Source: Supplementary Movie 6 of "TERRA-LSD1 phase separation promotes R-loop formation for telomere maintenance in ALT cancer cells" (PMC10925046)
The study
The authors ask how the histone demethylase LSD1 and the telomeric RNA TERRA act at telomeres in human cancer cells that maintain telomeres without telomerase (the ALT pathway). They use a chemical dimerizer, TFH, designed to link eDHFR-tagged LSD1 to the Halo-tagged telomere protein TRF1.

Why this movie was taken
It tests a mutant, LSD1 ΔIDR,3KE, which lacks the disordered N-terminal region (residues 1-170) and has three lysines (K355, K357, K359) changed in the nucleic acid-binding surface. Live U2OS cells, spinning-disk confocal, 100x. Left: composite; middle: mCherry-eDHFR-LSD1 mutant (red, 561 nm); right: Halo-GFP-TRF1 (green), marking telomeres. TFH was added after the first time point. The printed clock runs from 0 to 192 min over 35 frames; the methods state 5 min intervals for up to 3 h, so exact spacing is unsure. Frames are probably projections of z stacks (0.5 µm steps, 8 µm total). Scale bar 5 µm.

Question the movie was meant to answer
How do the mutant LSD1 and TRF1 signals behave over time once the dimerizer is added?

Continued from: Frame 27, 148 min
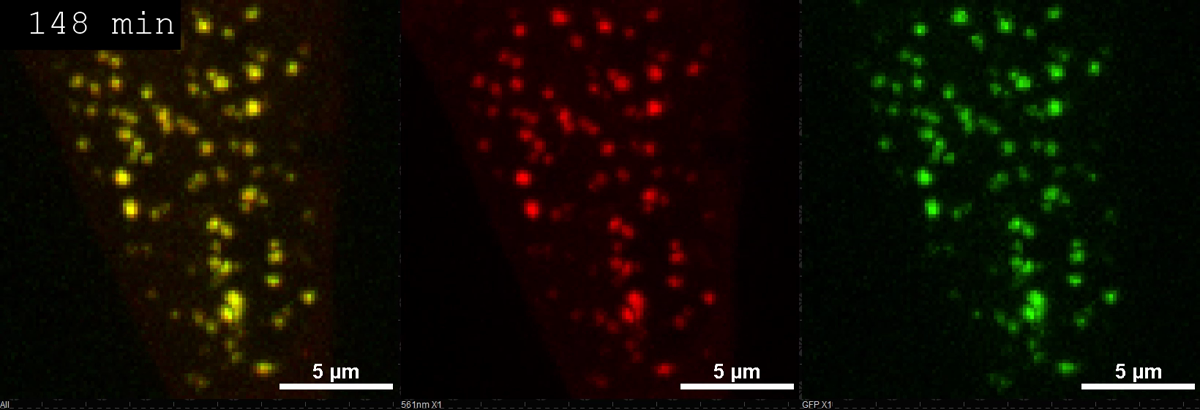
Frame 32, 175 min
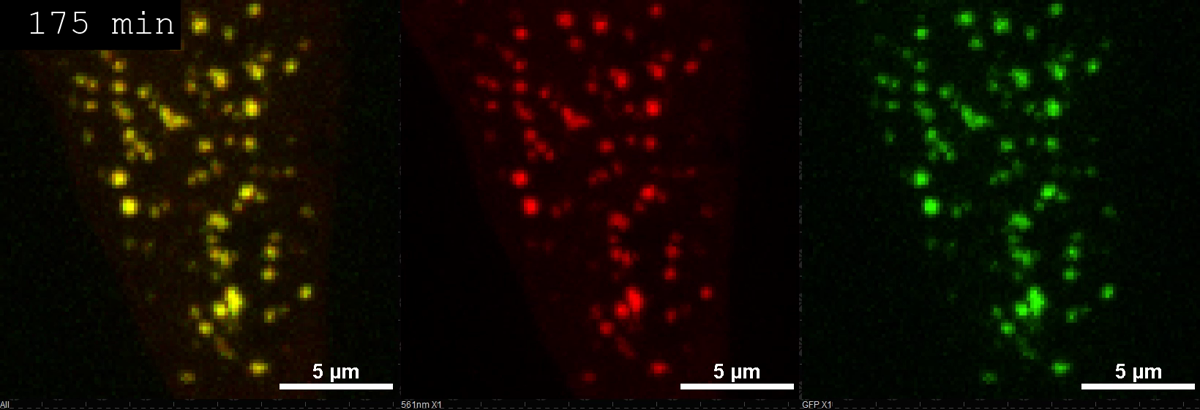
The telomeres are still making and breaking short-range contacts, nearly three hours into tethering of the LSD1 mutant, with some contacts now lasting. Two elongated TRF1 foci in the middle of the nucleus, separate at 148 min, approach and join by 164 min into a wedge that persists to 175 min. Mutant LSD1 takes the same shape. The pair above the large group, which had been edging together, closes from about 0.6 to 0.4 µm and becomes one elongated spot, and the free-edge pair that merged by 137 min is still a single focus. In the other direction, a small focus leaves a bright neighbour by about 159 min and stays apart. The stack on the far side draws together from about 1.1 to 0.85 µm, then partly reopens.

The large group separates more clearly into a bright focus and a smaller partner by 159–164 min, and they remain touching without recruiting neighbours.

The wedge lasts only about 11 min in view, so it could be overlap or a transient contact. Chromatin jostling can explain the reversible contacts, but the lasting pairings leave weak, short-range cohesion open. The mutant stays docked at a steady ratio to TRF1, yet its long occupancy produces no nucleus-wide clustering.

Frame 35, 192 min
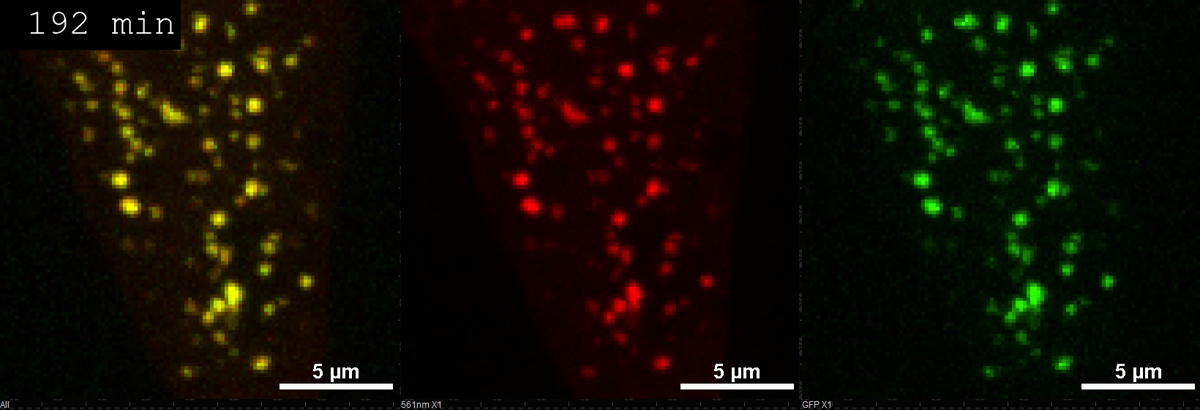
The telomeres end the recording still jostling within their neighbourhoods, with one change in the large group: a separate focus beside it moves in from about 1.0 to 0.6 µm from the smaller partner, largely by 181 min, and stays against it to 192 min, forming a chain of three. Mutant LSD1 shows the same chain. This is one short-range contact, perhaps overlap in depth, and the spots remain distinguishable.

The pair above the large group, about 1 µm apart at 78 min, completes its slow approach and is one compact focus by 186 min. Elsewhere one member of a dim three-part row leaves its partners and drifts toward another focus. The wedge persists to 192 min, about 28 min in all, and the free-edge pair has now stayed merged for about 55 min. A few neighbours therefore join lastingly, though weak cohesion, confinement and stacking in depth remain indistinguishable.

After three hours, tethering persists without nucleus-wide clustering, and most telomeres remain separate. Docking alone therefore appears insufficient for marked coalescence; attributing this to the lost N-terminus or altered lysines requires wild-type and single-mutant comparisons.

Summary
Halo-GFP-TRF1 marks telomeres in this ALT nucleus, and TFH ties the eDHFR-tagged LSD1 mutant to them without needing its N-terminus or the three lysines. At 0 min the mutant was diffuse, about 1.5 times stronger in the cytoplasm than in the nucleus, with a few faint spots. Distinct foci appeared on telomeres by 9 min. Mutant LSD1 then rose steadily, its ratio to TRF1 growing about 3.5-fold from 9 to 78 min before levelling off; the small later rise mainly reflects dimming of TRF1. Meanwhile the cytoplasmic excess disappeared by roughly 94–110 min. Telomeres therefore probably act as a sink for protein that reaches them slowly.

The telomeres mainly jostled within neighbourhoods. The large pre-existing group tightened at 56–62 min, showed two lobes at 67–78 min, compacted by 94 min and gained a neighbour around 181 min. A few neighbours joined lastingly: a free-edge pair became one focus by 137 min, two foci formed a wedge by 164 min, and another pair closed by 186 min. The cell also narrowed, from about 14 to 9 µm where measured, and the telomere field narrowed by about a tenth.

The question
Mutant LSD1 is recruited to TRF1 foci by 9 min, accumulates for about 80 min and stays there to 192 min, whereas TRF1 foci remain dispersed without nucleus-wide clustering. Comparing 0, 9, 40, 78 and 192 min shows this best. The movie answers the descriptive question clearly for one cell. Some local coalescence is likely: a few pairs merge for tens of minutes, though stacking in depth could mimic this, and the fall in TRF1 focus number is partly dimming (about 30%). For comparison, in the paper's Supplementary Movie 1 (a related LSD1 fusion without the 3KE change, TERRA not depleted), foci visibly fuse into large round bodies. In Supplementary Movie 5 (TERRA knockdown) they mostly stay small, apart from one group that enlarges late. Here they resemble the latter more. Recruitment alone appears insufficient for marked clustering. Single cells cannot assign the difference to particular residues, and full-length and single-mutant LSD1 would be needed.

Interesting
First, cytoplasmic mutant LSD1 falls as telomeric signal rises. Slow import followed by trapping could explain this; bleaching may contribute to the loss but cannot explain the focal gain. In Movies 1 and 5 the fusion starts in the nucleus and most loading is done within about 26–36 min, which fits supply as the limit here. I am moderately confident. The missing nuclear localization signal is one possible reason, but the fusion in those movies is nuclear and apparently carries the same deletion, so it may not be the whole cause. Adding a localization signal should speed loading, and a no-TFH control would measure bleaching.

Second, the pre-existing telomere group changes shape but survives for three hours. It may be an ALT-associated PML body or simply telomeres confined in neighbouring chromatin. Confidence is low. PML and TERRA labelling, with PML depletion, would distinguish these.

Third, the cell narrows on both sides, mostly before 40 min on the free edge and around 56–72 min on the other, while the telomere field shifts and is squeezed. Shape change may transmit force to the nucleus and alter telomere encounters, mimicking attraction; a squeeze of a tenth cannot by itself explain pairs that close from about 1 µm. I am fairly sure of the narrowing, less sure of the mechanism. Tracking telomeres in 3D against a nuclear-envelope marker, on micropatterns or with myosin inhibited, and without TFH, would test it.

